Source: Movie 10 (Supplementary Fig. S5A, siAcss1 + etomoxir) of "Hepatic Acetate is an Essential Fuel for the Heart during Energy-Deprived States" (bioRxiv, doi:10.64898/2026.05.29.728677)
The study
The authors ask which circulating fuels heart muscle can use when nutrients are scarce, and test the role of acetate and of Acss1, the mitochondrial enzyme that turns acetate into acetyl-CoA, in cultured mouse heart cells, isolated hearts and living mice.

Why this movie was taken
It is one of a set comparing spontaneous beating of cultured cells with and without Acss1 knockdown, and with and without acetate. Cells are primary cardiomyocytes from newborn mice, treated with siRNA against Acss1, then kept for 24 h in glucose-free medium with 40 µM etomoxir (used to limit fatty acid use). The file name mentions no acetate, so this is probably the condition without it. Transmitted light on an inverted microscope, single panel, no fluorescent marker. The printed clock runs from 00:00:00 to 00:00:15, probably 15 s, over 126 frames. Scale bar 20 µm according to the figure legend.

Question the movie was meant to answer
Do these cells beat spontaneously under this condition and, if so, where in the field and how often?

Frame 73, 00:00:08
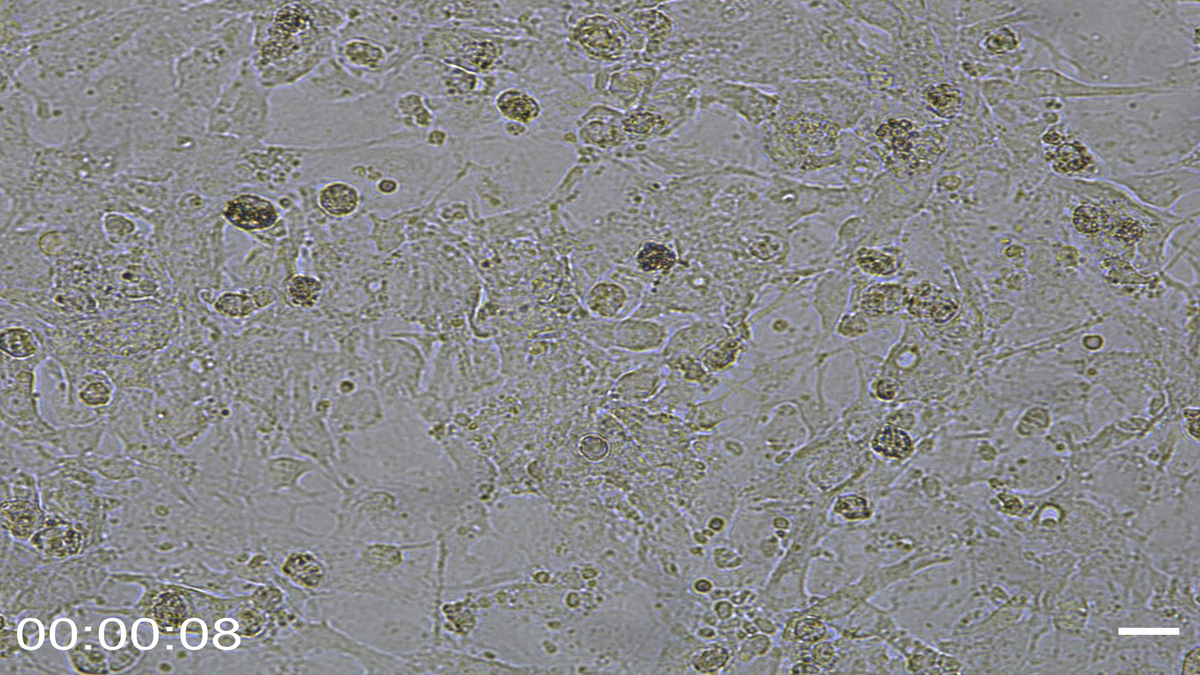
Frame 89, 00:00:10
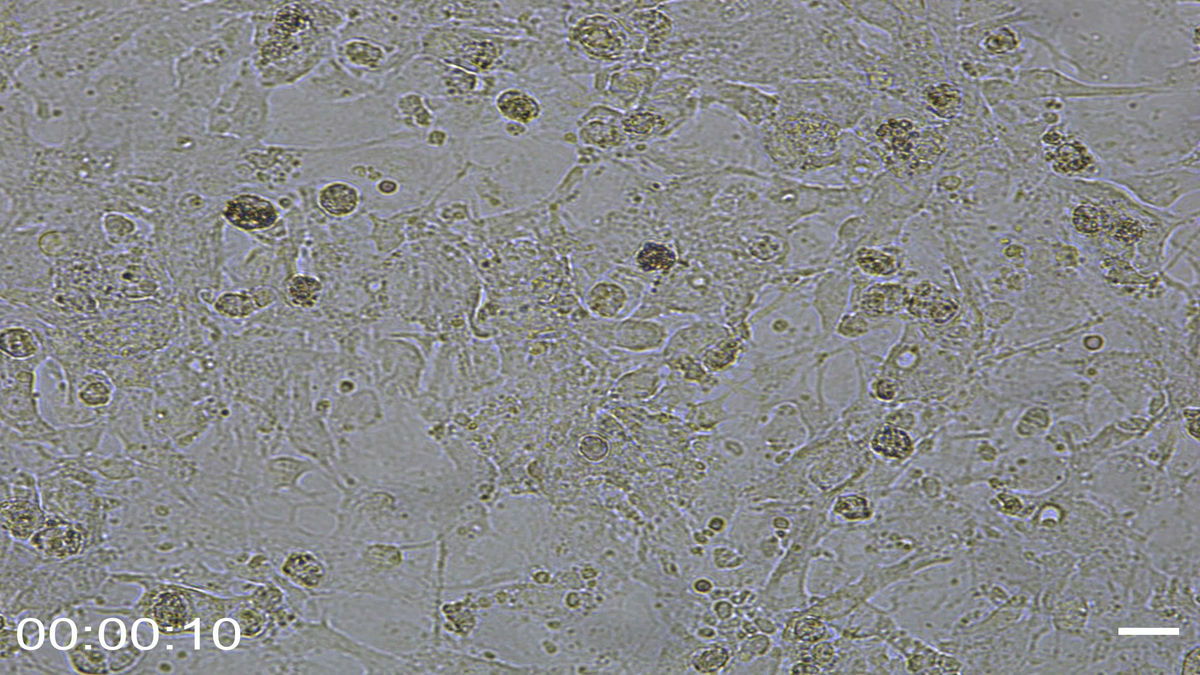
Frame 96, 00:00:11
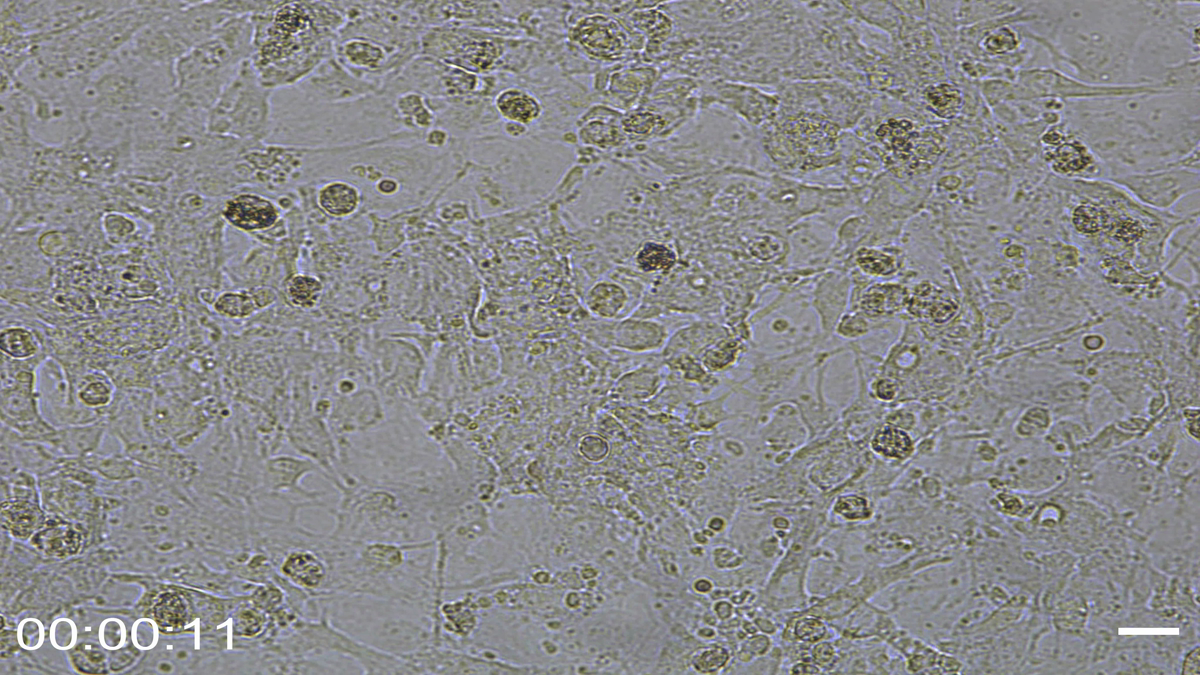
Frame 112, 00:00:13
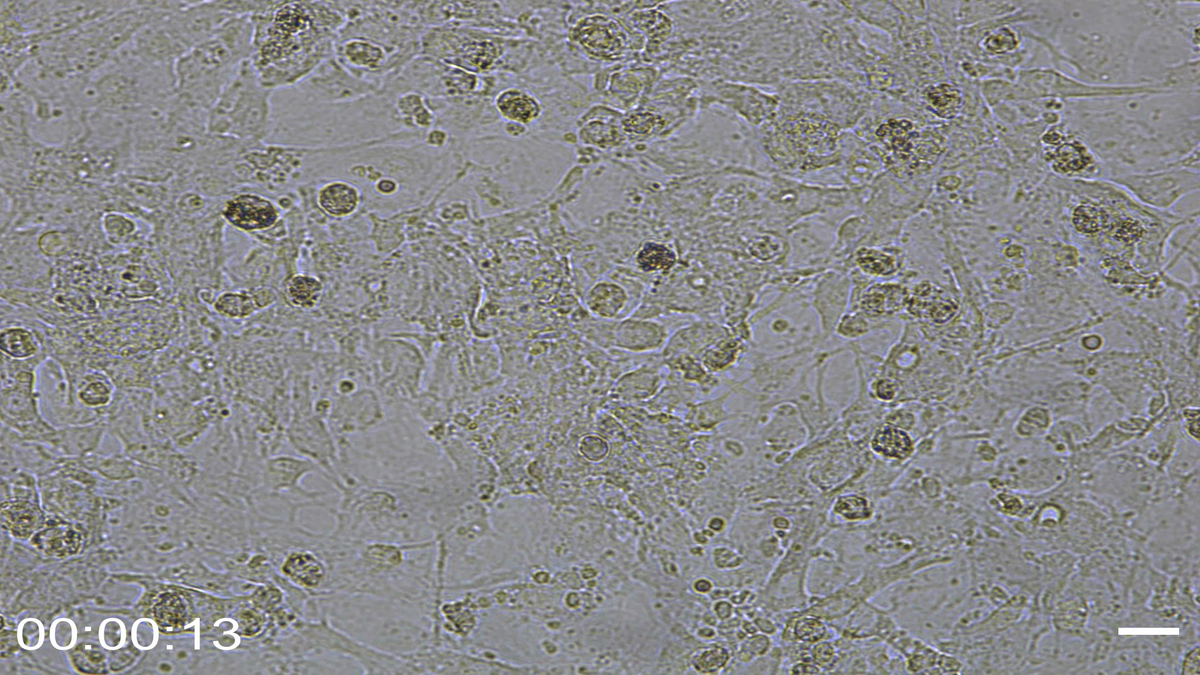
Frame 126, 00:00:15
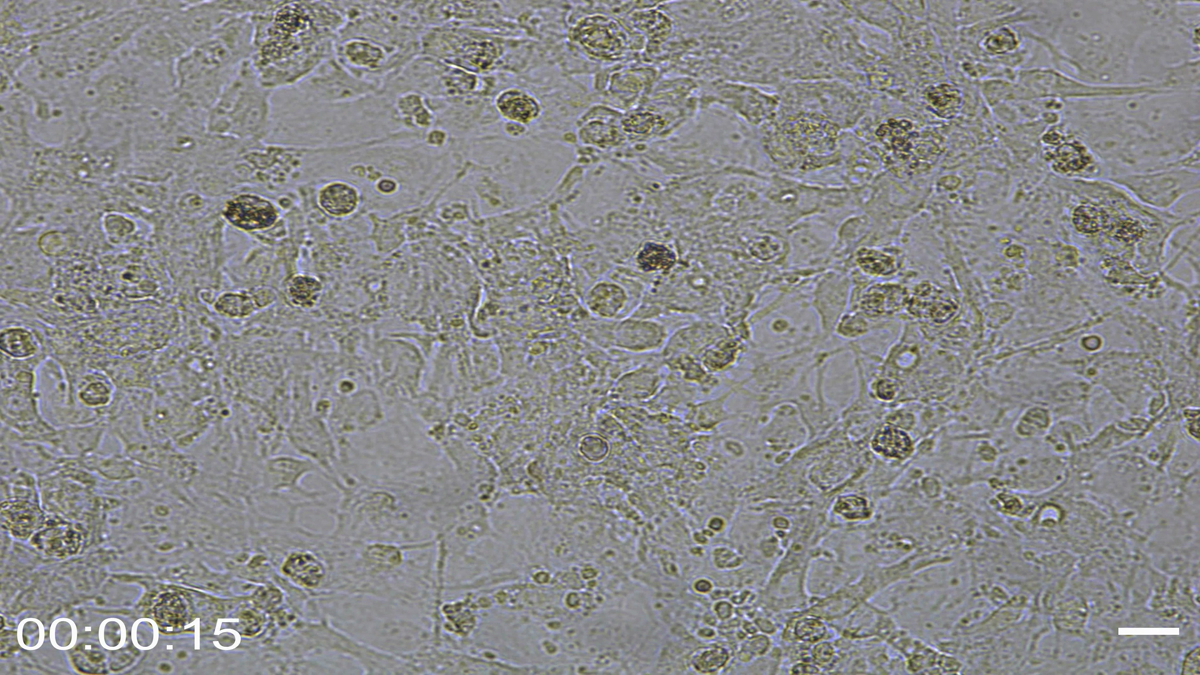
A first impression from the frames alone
A small spreading contraction is followed about half a second later by a larger, nearly simultaneous twitch in the same group. The notes record a narrow strip (about 20 µm) shortening from a small spot, relaxing, then a region about 45 µm wide drawing inward almost at once by up to about 0.3 µm and tugging the adjoining thin cell. In other cardiac cells, spontaneous sarcoplasmic reticulum calcium release can drive inward sodium-calcium exchange current, a delayed afterdepolarization, which sometimes triggers an action potential. The order here, local then regional, would fit such a store-driven start. If so, these starved myocytes remain excitable and what is missing is regular pacemaking or spread, not contraction. The half-second gap is long for direct triggering, so two independent releases, or partial reload followed by a second release, are real alternatives. This is the strongest and most structured event in the movie, and the background does not explain it.

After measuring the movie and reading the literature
Two local twitches in quick succession, once
In a nearly silent starved heart-cell culture, one small cell group makes a small travelling contraction and, half a second later, a larger one in a partly different place; this was seen once, and nothing in this or the related movies shows that the first causes the second.

First, what could not be shown: no test here links the second contraction to the first. Calcium and voltage were not recorded, and the pair occurs once.

After a day without glucose, with fatty acid use limited by etomoxir, these Acss1-depleted newborn mouse heart cells are almost still. After removing drift and camera-row vibration, I detected four clear local contractions in 15 s. Two of them are the reported pair. A strip shortens in frames 95-97, is nearly at rest in frame 98, and a larger contraction follows in frames 99-101, reaching 1.2 pixels (about 0.4 µm) against 0.02 pixels of background. A second tracker agrees. Nothing else in the field joins in.

The first contraction travels 5-8 µm in about 0.24 s. The second begins near where the first ended, reaches a lower branch one frame later, and leaves the first's starting point passive. So it was not shown to be nearly simultaneous. Yet this stagger decides nothing: in the beating glucose culture, neighbouring sites are offset by a frame in 26% of sampled site-pair beats, and stretching before contraction also occurs there. At 8.4 frames per second an electrical beat can look staged.

Is the pair more than coincidence? Within this movie, random time shifts give such a pair 4% of the time, but the place was chosen after looking. Elsewhere there is no excess: 8 pairs among 48 contractions in the etomoxir culture without siRNA, where 11 are expected, and only 3 of 8 start nearer the end of the first; none among 12 contractions in the knockdown culture with acetate. The control-siRNA etomoxir movie is spoiled by debris.

I therefore read this as two local contractions of one small cluster with no demonstrated link. A store-driven action potential remains possible, about one in four. A slow relay from the end of the first is possible but less likely.

The paper plots a low, non-zero beat rate for this condition (Fig S5B), unchanged contraction amplitude with a lower rate in etomoxir (Fig 2H-K), and disordered activation in Acss1-knockdown hearts (Fig 3D-G). I found no mention of local or paired contractions. Local calcium waves preceding larger triggered contractions are already known in rat muscle (PMC6062622) and in mouse cells with disturbed mitochondria (PMC3857829). What remains is small: residual activity in starved cultures, here and in two related movies, is local, so one beat rate for a field hides where it happens. Faster calcium and voltage imaging would decide the cause.

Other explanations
(1) Store release -> exchanger current -> action potential (first reader): about 25%. For: local then regional order; second larger and brief; glucose beats show the same one-frame stagger, so the stagger does not count against it. Against: about 0.24 s from the end of the first to the onset of the second; the first's origin stays passive (refractory stores could explain this); no spread beyond about 50 µm (poor coupling could explain this). The deciding test, voltage and calcium imaging, cannot be run here.
(2) Relay: the second is started from the end of the first through slow calcium spread or release in a neighbour, about 12%. For: 1 of 1 pair here starts near the first's end. Against: 3 of 8 pairs do so in Movie 2 and pairs there are not in excess.
(3) Stretch by the first triggers the second: about 10%. The first event's clearest stretch is at its right end, near x 800 (about 1.3%), whereas the second starts to the left, so support is lacking.
(4) Artefact (vibration, rolling-shutter bands, compression, debris): under 3%; bands exist but were removed, and the motion converges locally by two methods.

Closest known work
Nearest: PMC6062622 (opened, passages): rat trabeculae, calcium waves in single myocytes synchronize and can trigger a propagated contraction; onset spread hundreds of ms for waves, 0-1 ms for action potentials. Same: local activity before a larger contraction. Differs: isoproterenol and caffeine, calcium imaged, whole-muscle spread. Left as new here: one uncaused-looking pair in starved newborn mouse cells, without calcium data.
PMC3857829 (opened, passages): mouse ventricular myocytes; mitochondrial depolarization increases calcium waves and triggered action potentials; oligomycin and iodoacetic acid did not mimic this. Differs: adult single cells, high calcium, uncoupler.
PMC9221049 (opened, passages): model; seven myocytes needed to start a propagating action potential in a 1-D strand.
PMC7758443 (opened, passages): model of intra- and intercellular calcium waves and stretch.
PMC5059139, PMC7771078 (abstracts only): asynchronous local calcium oscillations in early mouse heart; calcium exchange between neighbours after laser injury.

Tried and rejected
Relay as a general behaviour: rejected by the pair test (Movie 2: 8 pairs against 11.3 expected, 3 of 8 near the first's end; Movie 11: 0). Stagger as evidence against an action potential: withdrawn after the glucose control showed the same in 26% of site-pair beats; that control is itself weak, because 3.7 Hz beats at 8.4 frames/s are undersampled and displacements there exceed the range where the motion estimate is linear. Global drift (0.36 px over the movie) and row bands: cannot make the events. Sites (390,187) and (1097,341) flicker throughout and were treated as floating bodies. Earlier copies of the pair: none. Movie 7: debris. One script failed, replaced by a check.

